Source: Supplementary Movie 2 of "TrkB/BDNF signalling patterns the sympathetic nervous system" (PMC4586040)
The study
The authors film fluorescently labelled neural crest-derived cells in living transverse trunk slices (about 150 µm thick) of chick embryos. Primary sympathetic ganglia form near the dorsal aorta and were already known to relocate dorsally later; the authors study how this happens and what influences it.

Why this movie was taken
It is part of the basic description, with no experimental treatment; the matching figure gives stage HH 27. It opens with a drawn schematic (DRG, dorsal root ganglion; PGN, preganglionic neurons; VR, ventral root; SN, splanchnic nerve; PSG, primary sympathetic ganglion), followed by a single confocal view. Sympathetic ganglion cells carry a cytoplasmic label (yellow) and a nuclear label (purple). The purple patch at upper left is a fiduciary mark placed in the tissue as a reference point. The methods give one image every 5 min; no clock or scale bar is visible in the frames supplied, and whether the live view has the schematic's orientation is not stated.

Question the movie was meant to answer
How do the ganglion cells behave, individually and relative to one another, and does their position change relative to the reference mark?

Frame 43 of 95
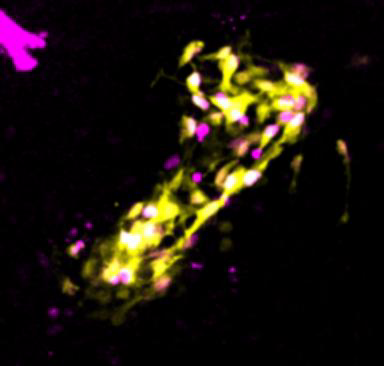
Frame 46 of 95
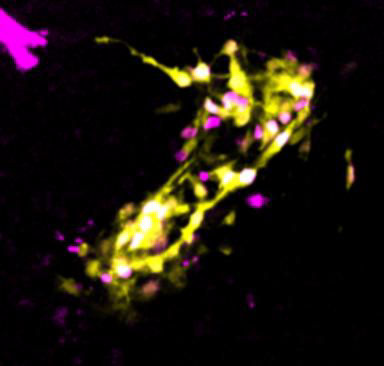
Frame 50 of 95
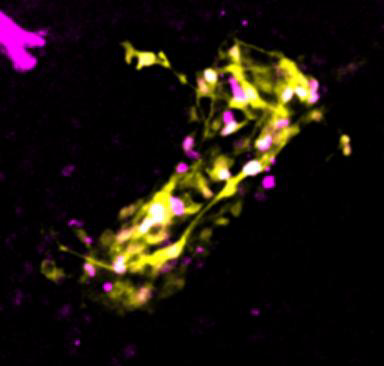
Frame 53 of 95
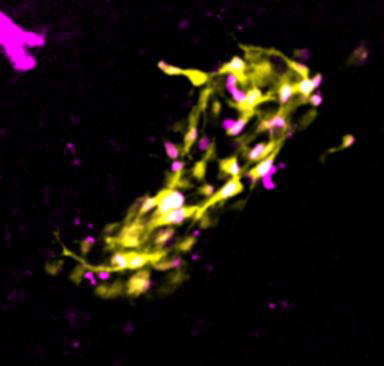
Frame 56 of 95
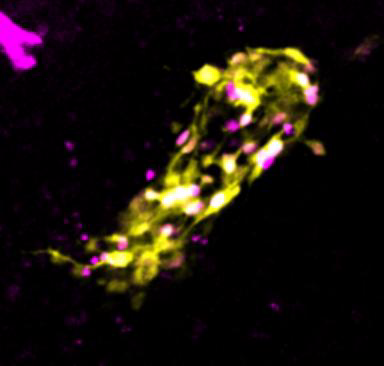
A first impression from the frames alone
The ganglion redistributes by closing its rear onto a slow, wavering front. Seen: once the mark is almost still, the rear edge of the main body keeps advancing while the front gains very little, gives ground around frames 70-74 and regains it. The ganglion becomes shorter and its trailing group becomes a compact oval. The drawing and title suggest a cluster led forward by its front, but here followers account for most of the displacement. Uniform passive carriage cannot give such unequal movement. Inference: the front may be anchored or held at a boundary while the rest is pulled in by tension or mutual attraction, so gathering and later advance could be separate phases.

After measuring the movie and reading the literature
Migrating nerve cluster shortens from its tail end
In one film of a moving chick sympathetic ganglion, the trailing edge travels about five times as far as the leading edge and trailing nuclei move about twice as fast as leading ones, so the cluster shortens as it moves, a shape change the paper's own outline drawing already shows without comment.

First, the limits. This is one ganglion, seen in two dimensions with one tissue mark; the 3D test in several ganglia that would settle the claim cannot be run, and no mechanism is tested.

The question was whether the ganglion travels as a unit or closes up from behind. In frames 41-95 it does much of the second. Registered to the mark, which by then moves only about 5 px along the axis, the rear edge gains about 75 px and the front about 15, and the body shortens by about a fifth.

Fading rear cells could mimic this, and signal and nuclear counts do fall. But cells move too. Texture flows at about 1.7 px per frame in the rear and 0.45 in the front. Of nuclear tracks, 12 of 17 in the rear exceed 1 px per frame against 6 of 19 in the front; medians are 1.48 and 0.74. Looser linking widens the gap. Stricter linking narrows it (1.41 against 0.93, p = 0.15), and longer tracks are too few to decide. So the cells differ about twofold and the outlines about fivefold; 17 of 19 front tracks do go forward. The front also slips by 8-15 px around frames 62-70 and recovers by 86, by an uncertain amount because cells there change focus.

The mark itself moves about 30 px in the first 75 min, so the paper's 'stationary point' is not stationary then.

Elsewhere, 2 of 5 other movies show the rear closing on a still or retreating front, one early and one at the target. Movie 4, unperturbed, goes the other way. Ablation and BDNF block show no orderly closing by eye. There is no second mid-route film.

The source paper already draws the result: Fig. 1r overlays this ganglion at 0 and 6 h, shorter and rear-advanced. Fig. 4j, k plot approach and loss of area in wild type. The text calls the step elongation and coordinated migration and places condensation later. What remains is the measured front/rear difference and its overlap with the migration step, in one ganglion.

Cells following BDNF and piling up behind a front that has met the nerve fits the manipulations best; anchorage with tension, mutual attraction, or the rear contraction known in cephalic crest would look similar. The proposed separation into gathering and later advance is untested; here the two overlap. A sound, modest finding, largely visible in print.

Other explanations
1. Bleaching or focal loss of rear cells: about 10% as the main cause. For: area falls about 17% and rear signal from about 142 to 106 units; detected nuclei fall from 43 to about 20. Against: 17 of 17 rear tracks move forward and rear texture flows at about 1.7 px/frame. It probably adds to the edge shift.

2. Field drift or tissue carriage: about 5% for frames 41-95, since the mark moves only about 5 px along the axis and uniform motion cannot shorten the body. One mark cannot exclude non-uniform tissue deformation (about 10% more). In frames 26-41 the mark moves without rigid movement of the cell texture, so that stretch is unusable.

Mechanisms, if the description holds (all untested):
3. Independent chemotaxis with re-aggregation behind an early-arriving front: about 50%; fits the BDNF and ventral-root experiments.
4. Front anchored on axons or at a boundary, rest pulled by tension: about 25%; no axon label or recoil.
5. Rear-driven supracellular contraction: about 10%; predicts rear-to-front flow, but the front should advance too.
6. Other: about 15%.

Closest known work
PMC4586040 (opened, source), nearest: same ganglion, same shape change drawn in Fig. 1r, condensation plotted in 4k. Left over: measured front and rear speeds, and the overlap of shortening with the 'cluster migration' step, from one ganglion.

PMC7423382 (opened at passages): review of cephalic crest clusters with rear contraction sending rear cells forward, plus co-attraction. Same: rear-to-front flow. Differs: cell type, stage, actomyosin evidence.

PMC12822358 (opened at passages): rear contractility in mesenchymal crest clusters; same differences.

PMC11329663 (opened at passages; abstract): motor innervation positions mouse sympathetic cells; my search words found only a reference there, no matching live imaging.

PMC6218007 (Shellard 2018): tried, not in the open collection.

Searches in checks gave no front/rear measurement in sympathetic ganglia.

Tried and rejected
- Largest-component edges: front seemed to collapse in frames 71-75 because the thin bridge broke in the mask; replaced by all components of at least 150 px.
- Flow-advected points across movies: rejected. In Movie 4 they gave +85 px at the rear where the edge goes backward; end points drift inward by regression to the mean. The main-movie gradient of 100 to 15 px may share this bias and is not used as evidence.
- Nuclear tracking with strict linking or long tracks: too few tracks; difference not significant, and reversed at n = 3 against 1.
- Debris specks as extra marks in frames 26-41: could not be followed.
- Flow before frame 41: inconsistent between bins.
- Threshold edges in Movies 4 and 7: Movie 7 unstable across frames, so judged by eye.

